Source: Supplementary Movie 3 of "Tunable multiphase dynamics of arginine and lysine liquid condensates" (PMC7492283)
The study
The authors work in vitro, without cells, with liquid droplets formed when a positively charged homopolymer, poly-L-lysine (polyK) or poly-L-arginine (polyR), is mixed with the negatively charged nucleotide UTP or with poly-uridine RNA. They measure how the droplets differ physically and test what happens when both polymers are present.

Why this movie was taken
It belongs to a series testing order of addition at different UTP concentrations. Here polyR50 (50 residues) droplets are formed first with 3 mM UTP, and polyK is then added. PolyR50 carries Dylight594, false-coloured purple; polyK carries FITC, shown in green. Charge matching is taken as four polymer residues per UTP. Single merged view, spinning-disk confocal, in a coverslip-bottomed well. The printed clock runs from 0 to 298 s, about 1 s per frame. Scale bar 20 µm. How time zero relates to the moment of polyK addition is not stated for this movie.

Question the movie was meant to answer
After polyK is added to pre-formed polyR droplets, where do the two polymers go over about 5 min, and do the droplets change?

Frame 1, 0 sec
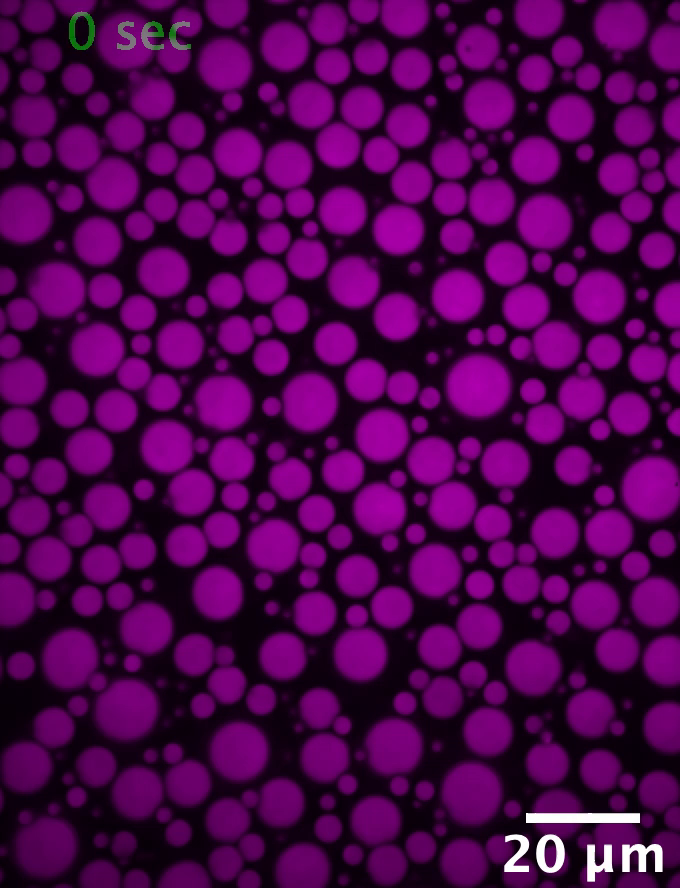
PolyR50 and UTP have separated into a dense liquid phase and a dilute solution, a process called complex coacervation. Each arginine side chain carries a positive charge, and UTP's triphosphate carries up to four negative ones, so a small nucleotide can bridge several peptide chains. These bonds break and re-form continually, so the network holds together yet flows. Work on related peptides suggests that arginine binds more strongly than lysine, because its flat guanidinium group adds directional hydrogen bonds and stacking on the base to simple charge attraction.

PolyK will probe that difference. It could dissolve into the polyR droplets, coat them, or draw UTP into droplets of its own. In balanced mixtures of UTP with polylysine and a short arginine peptide, the arginine phase forms the core and the lysine phase the shell (PMC12232295), so the outcome should depend on whether 3 mM UTP can neutralise both polymers.

At present the system looks like a polyR-only emulsion. Dylight594-polyR50 fills droplets from about 1 to 11 µm across evenly, with no core or shell, though one droplet already holds a dark pit about 1 µm wide. The surrounding solution is nearly dark, so polyR partitions strongly into the dense phase. Round outlines fit liquid shaped by surface tension. Many neighbours touch without having merged, but a single frame cannot say how fast they fuse. No FITC-polyK is detectable, so either it has not arrived or it is still too dilute to see.

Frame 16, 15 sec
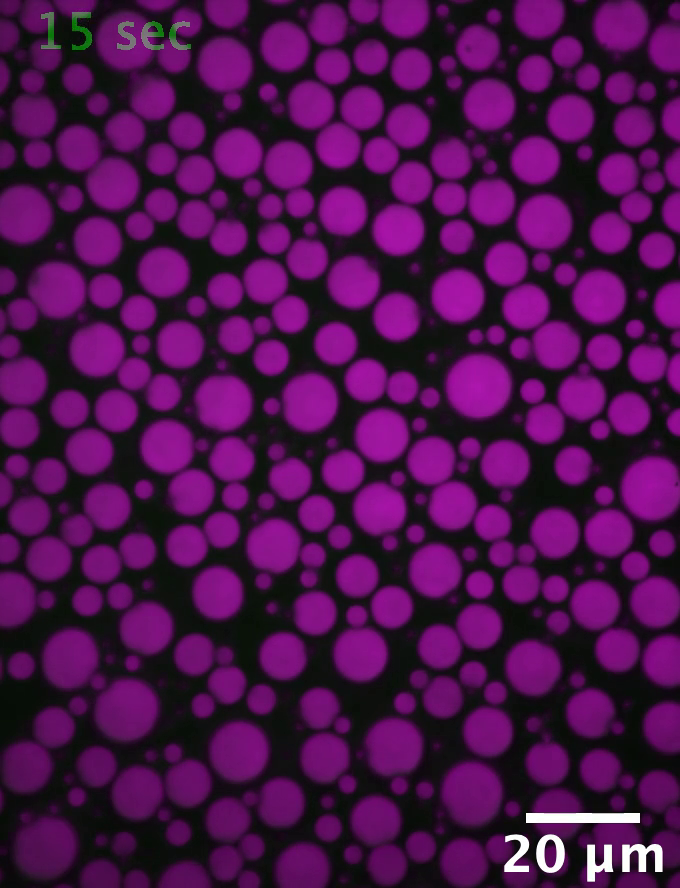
PolyK is now reaching the droplets. FITC is undetectable until 13 s, appears as a trace at 14 s and by 15 s forms a faint signal across the whole field that also slightly pales the polyR droplets. Diffusion would carry a short polypeptide only a few tens of micrometres in that time, so a field-wide rise points to mixing from the addition, or to light from polyK still above the focal plane. The second reading means the signal over the droplets cannot yet be taken as polyK inside them.

No FITC rim, bright spot or new droplet is visible, so polyK has not detectably concentrated or begun competing for UTP. Medium and large polyR droplets keep their position and even Dylight594 fill, but the smallest ones, below about 3 µm, grow dimmer while the largest sections widen by 1–2%. This begins before any polyK is seen, and it is what a focal plane rising through droplets that rest on the coverslip would show, so it is not evidence of polyR dissolving. I see no touching neighbours merge in these 15 s; probably they are held on the coverslip and a thin film of solution, or surface charge, keeps them apart.

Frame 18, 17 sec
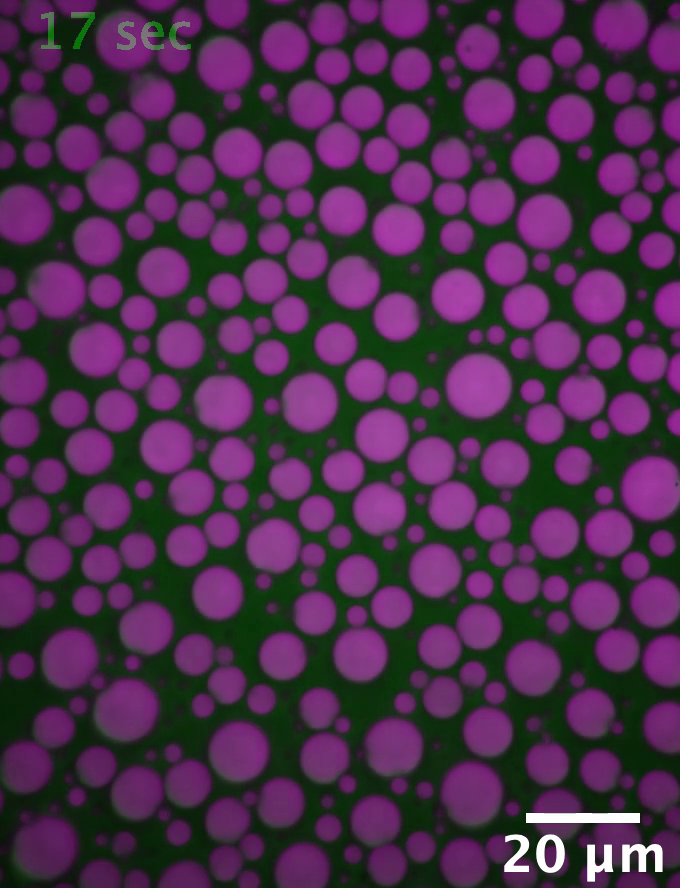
PolyK is now flooding into the solution around the polyR droplets. Its FITC signal climbs steeply at both 16 and 17 s, turning the dilute phase from nearly dark to clearly labelled across the field. This confirms that polyK has arrived, and the speed and breadth of the rise suggest bulk mixing rather than diffusion alone.

FITC also overlaps the polyR signal, most visibly in the larger droplets and as paler patches along one edge of a few. PolyK may be starting to enter there, exchanging places with polyR on UTP, but light from labelled solution above could add to the same signal. Several of the smallest droplets instead look darker than the surrounding solution, so polyK has not yet strongly concentrated in them.

The polyR droplets keep their size and position, and Dylight594 shows no obvious loss. Any competition for UTP has therefore not yet visibly shrunk or dissolved them, and no separate polyK droplets have appeared.

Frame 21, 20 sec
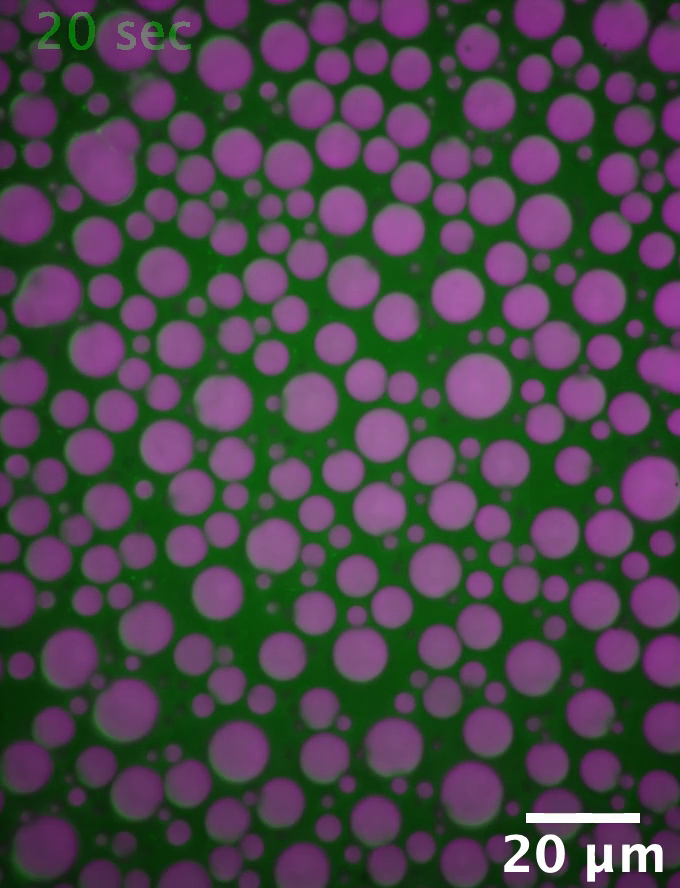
The polyR droplets have begun to coalesce as polyK accumulates around them. Two neighbours that had stayed apart join between 18 and 19 s, and by 20 s they form one elongated body pressed against a third droplet; two more droplets, at opposite edges of the field, have also become lobed. Joining within about a second shows that the dense phase is still fluid, with surface tension driving the lobes together, so only a fragile barrier had kept the neighbours apart. PolyK may be weakening it by changing surface charge or drawing UTP away, although flow from the addition could also push droplets together.

FITC-polyK keeps rising in the solution, and by 20 s it makes a thin, pale edge on many droplets and a few bright specks, including at the three-droplet junction. PolyK is probably beginning to gather with UTP at the polyR surface, and the specks could be the first polyK/UTP condensates. Most droplets keep their size and Dylight594 fill, so polyR is not visibly dissolving.

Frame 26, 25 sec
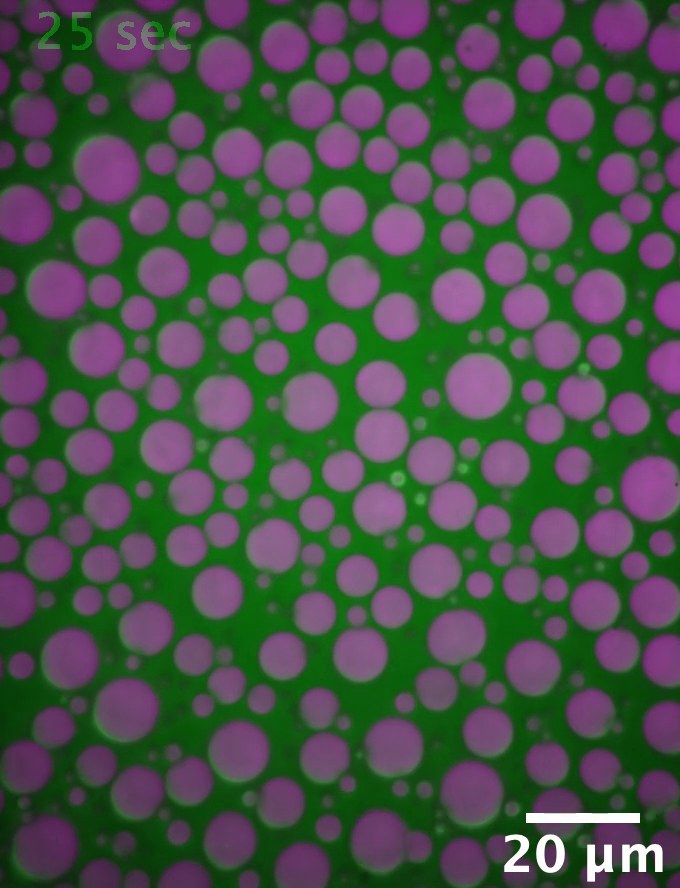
PolyK condenses briefly on the smallest polyR droplets and then lets go. FITC rims and caps spread from about 10 sites at 20 s to about 90 at 22–23 s, nearly all on polyR droplets a few micrometres wide or less; some small ones look filled, while others keep a Dylight594 core inside a FITC ring. PolyK is probably pairing with UTP, free or drawn from the droplet edge, into a condensate that wets polyR. In balanced UTP mixtures a polylysine shell around an arginine core is the expected arrangement (PMC12232295). The sites halve by 24 s and only about ten remain at 25 s. Dylight594 in the same droplets shows no jump over those seconds, so a focus shift does not explain the loss. More likely the shell dissolves: FITC in solution is still rising, and excess polyK may leave too few UTP charges per chain to hold a polyK phase together.

Coalescence continues. The three-droplet cluster is now a single sphere, and new pairs join at about 21 to 22 s, rounding over a few seconds, so the polyR phase still flows freely. Unmerged large droplets keep their size and Dylight594 fill. FITC over them, slightly above the solution at first, is now about a tenth below it.

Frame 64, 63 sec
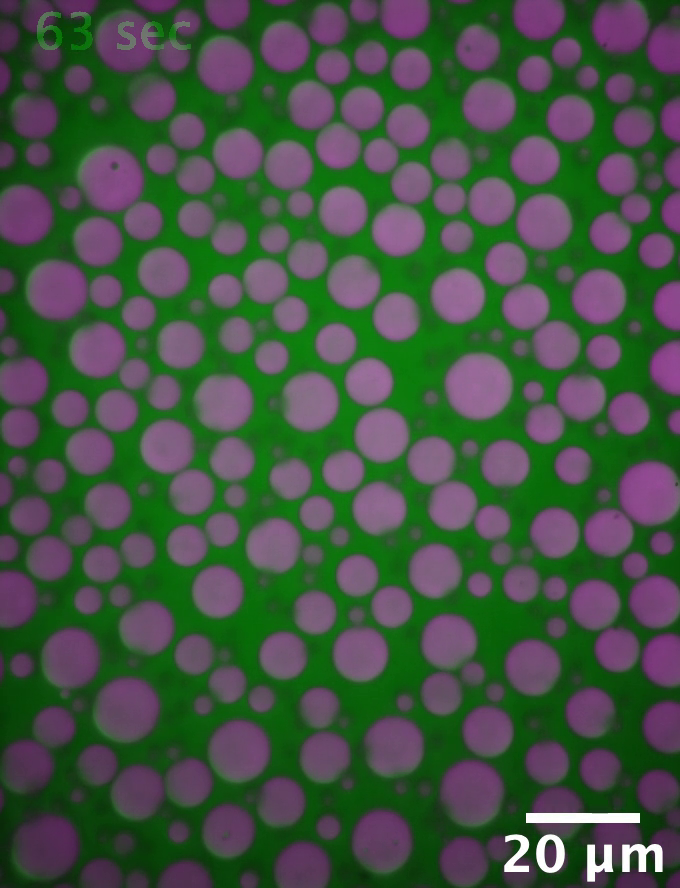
The droplets have settled into a slower phase, with polyK in solution around polyR rather than building its own condensate. The last FITC-rimmed small droplets are gone by about 28 s and do not return, so polyK's gathering at those surfaces was transient. PolyR probably holds most of the 3 mM UTP, leaving polyK too little to condense.

FITC-polyK in solution peaks at about 40 s and has slipped by about 4% at 63 s, so delivery is complete. FITC over large polyR droplets follows it at a steady 0.87–0.88 of the solution, which gives no sign of polyK building up inside.

Most polyR droplets below 3 µm drop out of view, while the largest sections stay the same or widen slightly. A focal plane rising through droplets on the coverslip would do this, and the fading began before polyK came, so it is weak evidence of dissolution.

Coalescence continues until roughly 29 s, then stops among clearly resolved droplets. Two large droplets that formed by these fusions now hold dark pits; one, first seen at 31 s, deepens to a spot about 1.3 µm wide. Solution trapped during fusion may have seeded them, as small vacuoles.

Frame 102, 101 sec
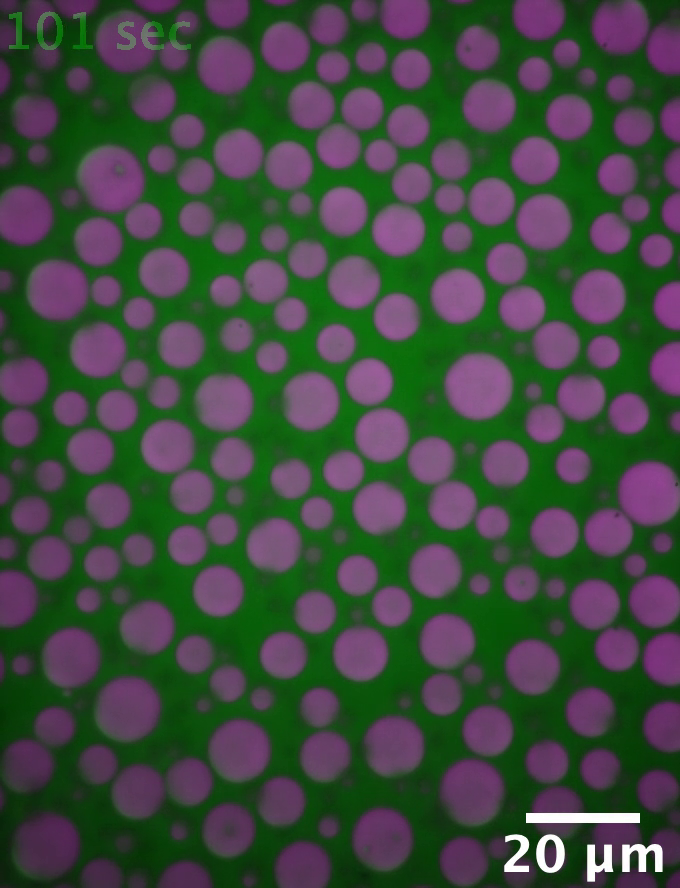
The emulsion is close to steady outside, with slow remodelling inside the droplets. I see no fusion, only a few droplets shifting by a fraction of a micrometre, so the burst of coalescence has ended although the dense phase was liquid.

The visible sections of polyR droplets shrink in a size-dependent way: by about a quarter in diameter for those 3–5 µm wide, 6% at 5–7 µm and under 2% above that. No class of droplets grows clearly, which argues against Ostwald ripening, where large droplets would gain what small ones lose. A focal plane still rising through droplets on the coverslip gives this pattern; some loss of polyR, or spreading on the glass, could add to it.

Tiny dark pits appear in a few more droplets. The older one widens from 1.3 to about 2.5 µm and, from about 82 s, its centre carries more FITC than the droplet around it. This favours a vacuole filling with polyK-containing solution, though refraction or defocus could contribute.

FITC falls by about 13% in solution and over droplets alike, probably through bleaching or further dilution. No polyK shell or separate polyK droplet has formed.

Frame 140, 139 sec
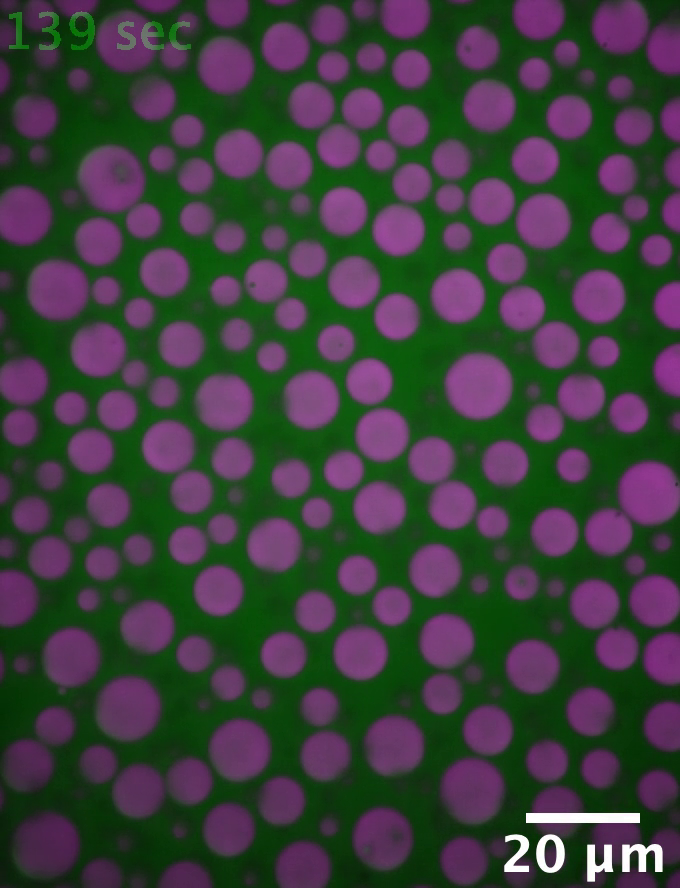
PolyR droplets are slowly enlarging internal pockets. The oldest one, in a large droplet formed by fusion, widens from about 2.5 to 4 µm as an irregular, polyR-poor patch, and two patches in another fusion-formed droplet grow, the more obvious to about 2.6 µm. Growth makes a trapped particle less likely. Probably water and excess ions are separating inside the dense phase as polyK shifts its charge balance, with solution collecting in the vacuoles; blurring as the focal plane moves could account for part of the width. Smaller pits appear in some droplets and vanish from others, as expected if vacuoles drift through the focal plane or empty at the surface.

FITC-polyK falls by about 18% in solution, and the droplets lose their pale cast in step rather than gaining FITC. This argues against visible polyK uptake as the cause of the fall, leaving bleaching or dilution more likely.

I see no fusion, polyK shell or separate polyK droplet. Visible sections of small polyR droplets keep shrinking, by about 13% in diameter at 3–5 µm against 2% for the largest, and several of the smallest are lost. Rising focus can produce this, so true dissolution remains unproven.

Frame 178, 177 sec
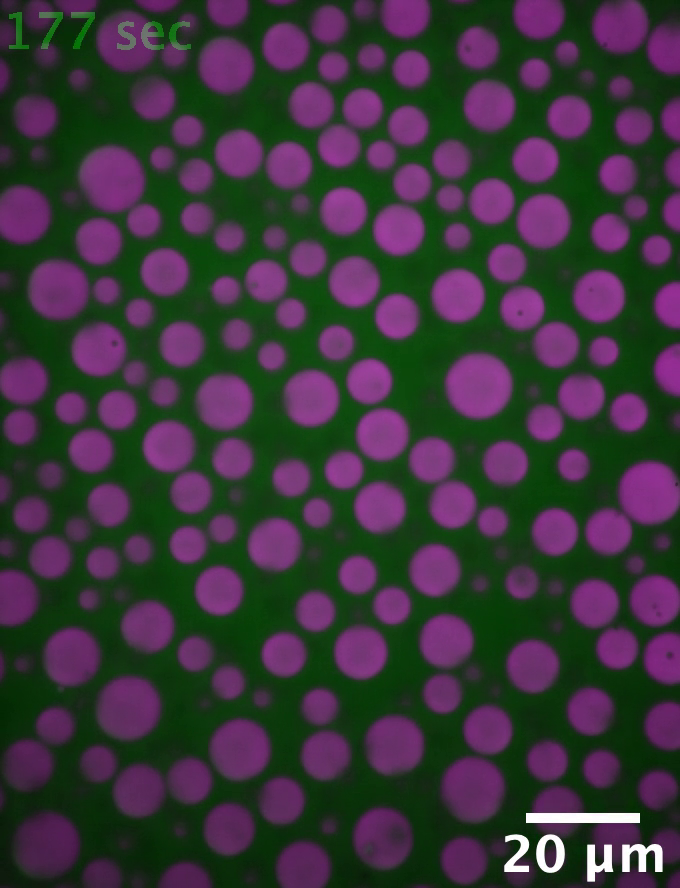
The polyR dense phase is still fluid enough to clear a large internal pocket within about a second. The oldest pocket, which took about two minutes to widen, is still nearly 5 µm across at 163 s and is gone at 164 s, leaving an almost even Dylight594 fill while neighbouring droplets do not change. Most likely the vacuole's thin wall of dense liquid ruptured at the droplet surface, above or below the imaged plane, and surface tension closed the cavity; a slow drift out of focus would not act so fast, though a quick move of the vacuole out of plane isn't excluded. Losing such a vacuole would change the diameter of this 13 µm droplet by only about 1–2%, so its unchanged size doesn't decide between them.

Elsewhere, a faint pit sharpens to about 1 µm in one droplet, new pits appear in a few others and some older ones fade. Water and ions are probably still separating from the polyR/UTP network.

FITC-polyK dims further without gathering in or on droplets, and there is no fusion. Sections of droplets below 7 µm shrink by another 5–10%, again largest in the smallest, as rising focus, spreading on the glass or slow polyR loss would all give.

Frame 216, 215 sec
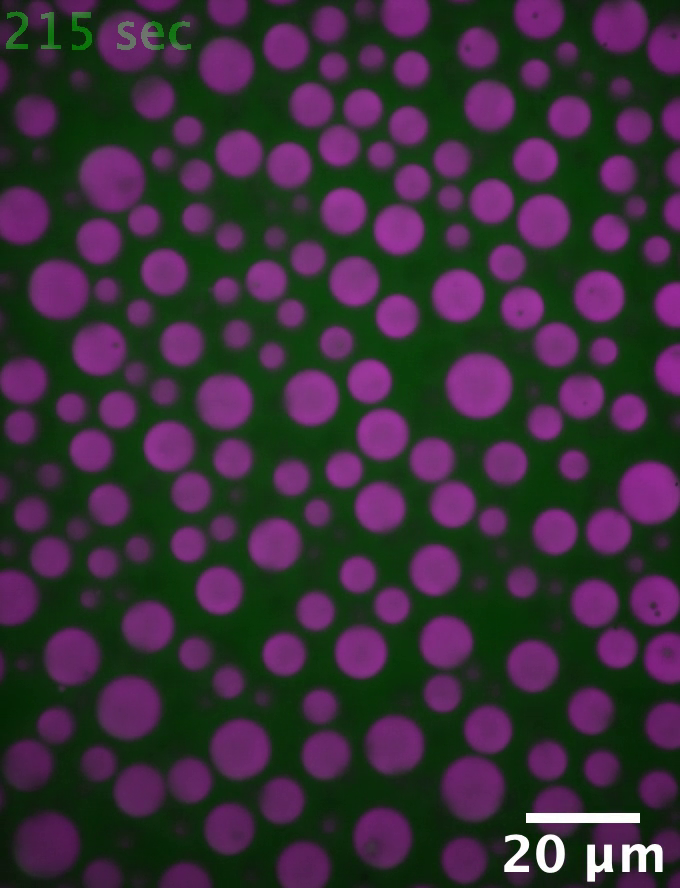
PolyR droplets again clear a large pocket abruptly while others form. In the large droplet that held two patches, the bigger one, about 3 µm wide, disappears between 200 and 201 s and Dylight594 refills the space; the other stays. A second closure within a second supports vacuoles that burst through the surface when their thin wall of dense liquid breaks. A small droplet also loses its mottled pocket by about 209 s. Others develop: a droplet near the edge of the field goes from faint specks to a tight pair of sharp pits, each about 1 µm wide, and the pit in its neighbour widens to about 2 µm. Water and ions are probably still separating from the polyR/UTP network. The pair may simply be moving into the focal plane.

The outer arrangement is fixed, with no fusion, but visible sections keep shrinking, by about 13% in diameter at 3–5 µm, 6% at 5–7 µm and 2% above. With no droplets growing, Ostwald ripening is unlikely; focus drift, spreading on the glass or slow loss of polyR remain.

FITC-polyK stays in the dilute solution and dims by about 15%, with no shell, visible enrichment in droplets or separate condensate. PolyR probably still holds most of the UTP.

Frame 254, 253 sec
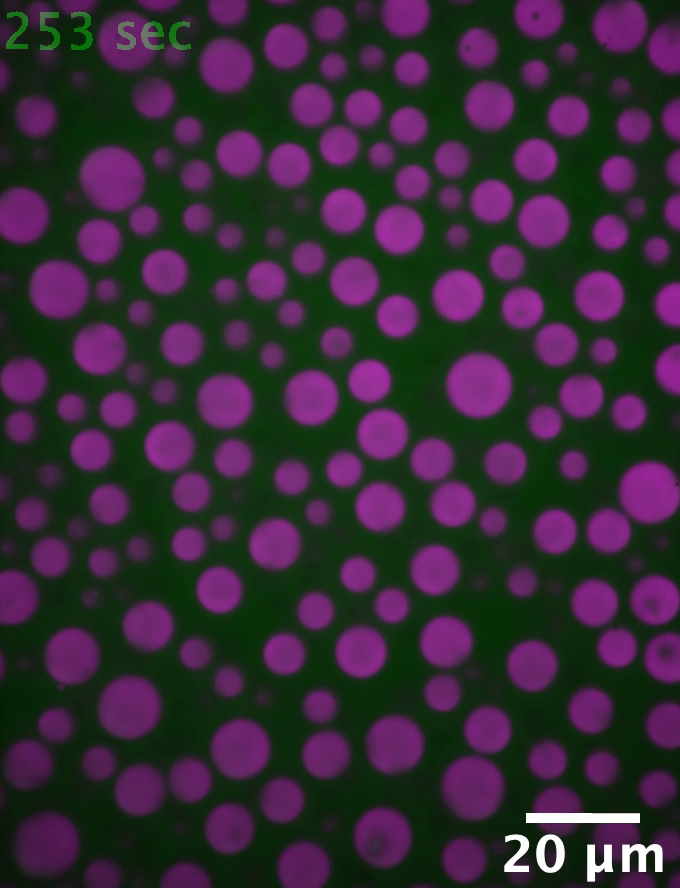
The polyR droplets keep remodelling inside, with some pockets fading and others growing, so the dense phase has not settled. Several small pits fade, and the tight pair of sharp pits softens and spreads into a patch about 2.3 µm wide. If these are vacuoles, they may be merging, emptying at the surface, or being reabsorbed as UTP, water and ions even out; a focal plane moving away from them would look similar. Meanwhile the pocket in the neighbouring droplet at the edge of the field widens from about 1.9 to 2.6 µm and darkens, a pocket about 4 µm wide persists in a large droplet, and a sharp pit elsewhere deepens without moving.

Outside, nothing rearranges and no droplets fuse. Visible sections still shrink, by about 11% in diameter at 3–5 µm, 4% at 5–7 µm and 2% above. By now even the largest are narrowing, which fits a focal plane above their widest level but could also include spreading on the glass or slow loss of polyR.

FITC-polyK dims by about 12% in solution without forming a shell, enriching droplets or condensing separately. PolyK is therefore still not visibly displacing polyR.

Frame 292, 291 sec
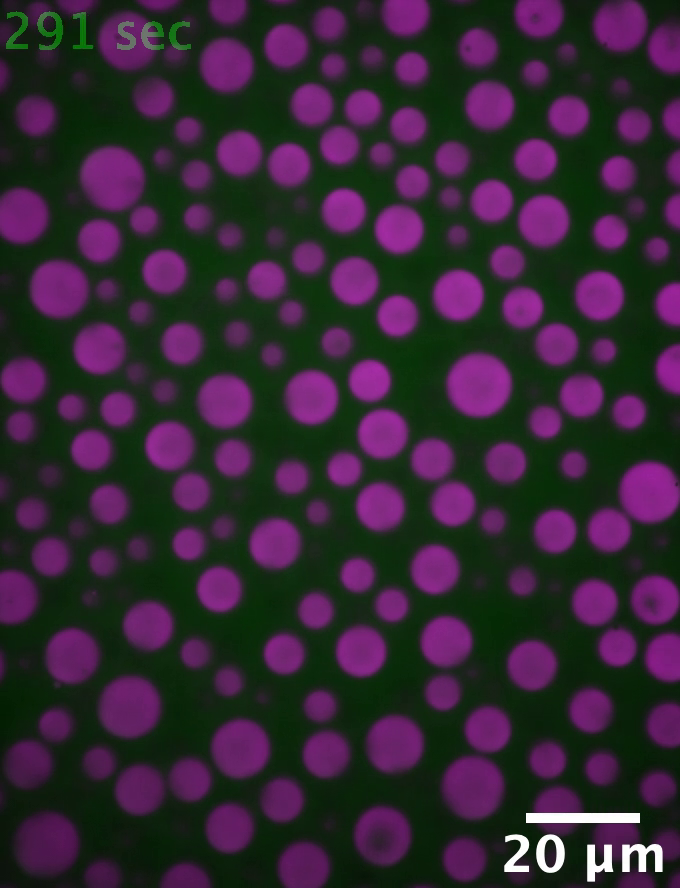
The polyR droplets remain a separate liquid after nearly five minutes with polyK, and their interiors can still change within a second. The droplet at the edge of the field whose central pocket had widened to about 3 µm keeps it until 280 s, then loses it by 281 s and refills evenly with Dylight594. Like the earlier abrupt closures, this fits a vacuole bursting through the surface better than slow reabsorption; a quick move out of plane remains possible. Its neighbour's blurred patch darkens, and the irregular pocket in a large droplet, about 4 µm wide, becomes rounder and more central, as surface tension would do to a growing vacuole.

Droplets do not fuse. Their visible sections shrink by about 9% in diameter at 3–5 µm and 1–2% in the largest, which focus drift, spreading or slow polyR loss could give. FITC-polyK forms no shell or separate condensate. PolyR therefore probably keeps most of the 3 mM UTP, consistent with arginine's stronger binding, leaving polyK largely in solution. Modest polyK entry is not excluded, because out-of-plane light blurs the comparison and FITC may be quenched in the dense phase; lysine-rich peptides are recruited into arginine/RNA droplets in other work (PMC6606616).

